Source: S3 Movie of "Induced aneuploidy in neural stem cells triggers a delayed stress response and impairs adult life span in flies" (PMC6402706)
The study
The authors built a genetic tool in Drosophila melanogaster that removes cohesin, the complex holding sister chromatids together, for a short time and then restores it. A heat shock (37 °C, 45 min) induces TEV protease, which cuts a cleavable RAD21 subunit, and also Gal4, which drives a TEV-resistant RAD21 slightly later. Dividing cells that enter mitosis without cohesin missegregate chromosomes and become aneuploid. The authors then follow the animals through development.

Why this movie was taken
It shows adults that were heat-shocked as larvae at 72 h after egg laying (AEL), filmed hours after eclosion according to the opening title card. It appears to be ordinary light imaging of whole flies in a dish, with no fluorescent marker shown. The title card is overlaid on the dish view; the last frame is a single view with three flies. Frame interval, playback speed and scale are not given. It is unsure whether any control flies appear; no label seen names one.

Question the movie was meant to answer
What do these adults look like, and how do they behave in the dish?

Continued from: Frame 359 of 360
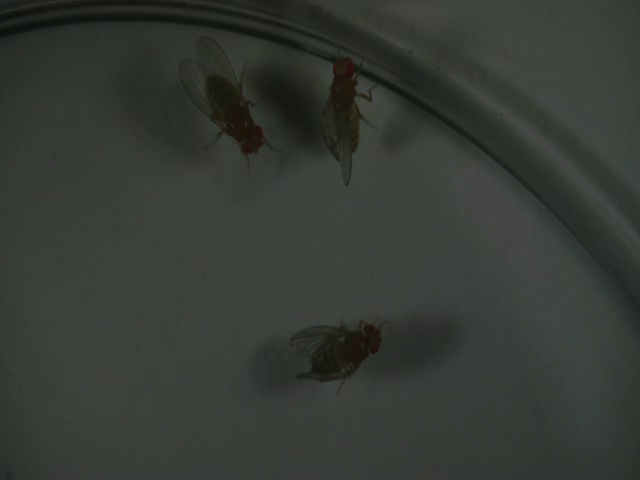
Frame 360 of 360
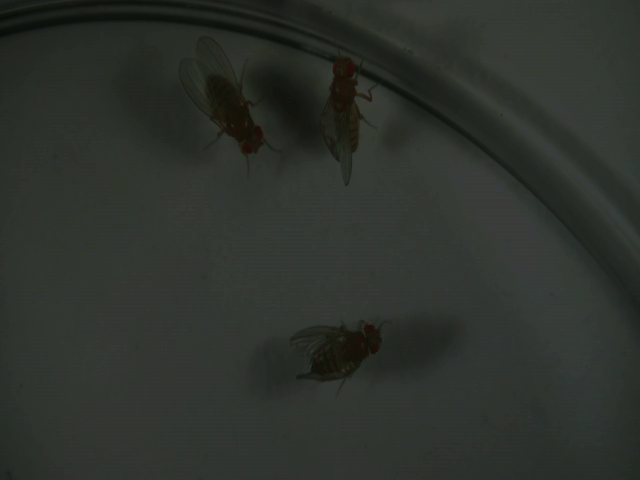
The flies make no visible movement over this last frame step. The lower fly's leg stays drawn in as a short stub near the eye, and the two flies by the wall keep the same foot positions. The view only darkens further, so one still frame says nothing new about motor control, and the lower fly's next reach, if there was one, is not recorded.

The animals end with recognisable eyes, jointed legs, banded abdomens and mostly broad wings, so their imaginal discs and histoblasts built adult organs despite the cohesin cut. They stand and move single limbs, yet none is seen to walk. That contrast between good body form and poor locomotion would fit discs that replaced aneuploid cells while neuroblast lineages could not. The movie shows only the behaviour, however: neither karyotypes nor neurons are visible, and with no identified controls, slippery footing or resting remains possible.

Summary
Cutting cohesin at 72 h AEL should make dividing disc cells and neuroblasts missegregate chromosomes; restored RAD21 cannot repair those karyotypes. In other work, aneuploid wing discs lose cells by apoptosis, whereas aneuploid neuroblasts leave the cell cycle early (PMC4660207). The adults fit better recovery in discs than in neural lineages but do not show its cause.

Three flies emerge from beneath the title card over what behaves as a held still (frames 68–92), with recognisable eyes, jointed legs, banded abdomens and mostly broad wings. From about frame 94, the lower fly repeatedly extends and folds one leg, a foreleg or middle leg. Many of these reaches pull: the thorax is drawn toward the foot by roughly 3–7% of a body length, then springs back within one frame as the leg shortens (for example at 103, 136, 219, 263, 330 and 359). Others, such as 334–351, barely move the body. The fly beside the wall fly slides back by 220, replaces legs around 210–257, edges forward near 265 and drops back after 300; the wall fly turns its head and slips back around 105–122, then stays almost still. Motor neurons and muscles therefore work and produce force, yet no fly walks before the fade ends at 360. The frame interval is unknown, so durations cannot be given.

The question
The movie answers this partly. The adults look largely well formed, as frames 183 and 335 show best, although the lower fly holds its wings splayed and the wall fly has a creased, apparently short wing. They stay upright and move single limbs, but gain no lasting ground: the lower fly's body, pulled forward by 122, is back by 124. This fits impaired coordination. No righting, climbing or startle response is seen, and no control flies are identified here, so resting or poor grip remains possible in this dish. In the same paper's climbing movies, one group of flies climbs the cylinder while the other stays at the bottom; read in title order, controls (S4) and brain-rescued flies (S6) climb and 72 h heat-shocked flies do not. That makes a real, largely neural deficit likelier, although neither aneuploidy nor neural damage is visible in this movie.

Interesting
1. One leg pulls and the body recoils while the neighbouring legs do not step (lower fly, 94–359). Inter-leg coupling or load sensing may be lost, so the other legs never step to keep the ground gained, or the foot may slip on the dish. I am confident of the pull and recoil, not the cause. Film heat-shocked controls and brain-rescued flies on smooth and rough surfaces and compare foot slip with leg coordination.

2. Wing defects differ between animals and sides. The wall fly's creased wing and the lower fly's splayed, narrowed wing could reflect local disc loss, failed expansion or faulty wing-hinge muscles. Confidence is moderate for abnormal form or posture, low for cause. Mount the wings, score many flies, and mark dying disc cells after heat shock.

3. Activity differs among animals, from sustained pulling to near stillness. Random missegregation could damage different lineages in each fly, but three animals may simply differ in arousal. Confidence is low. Track individuals repeatedly, then count lineage-marked neurons in their nerve cords and compare them with behaviour.

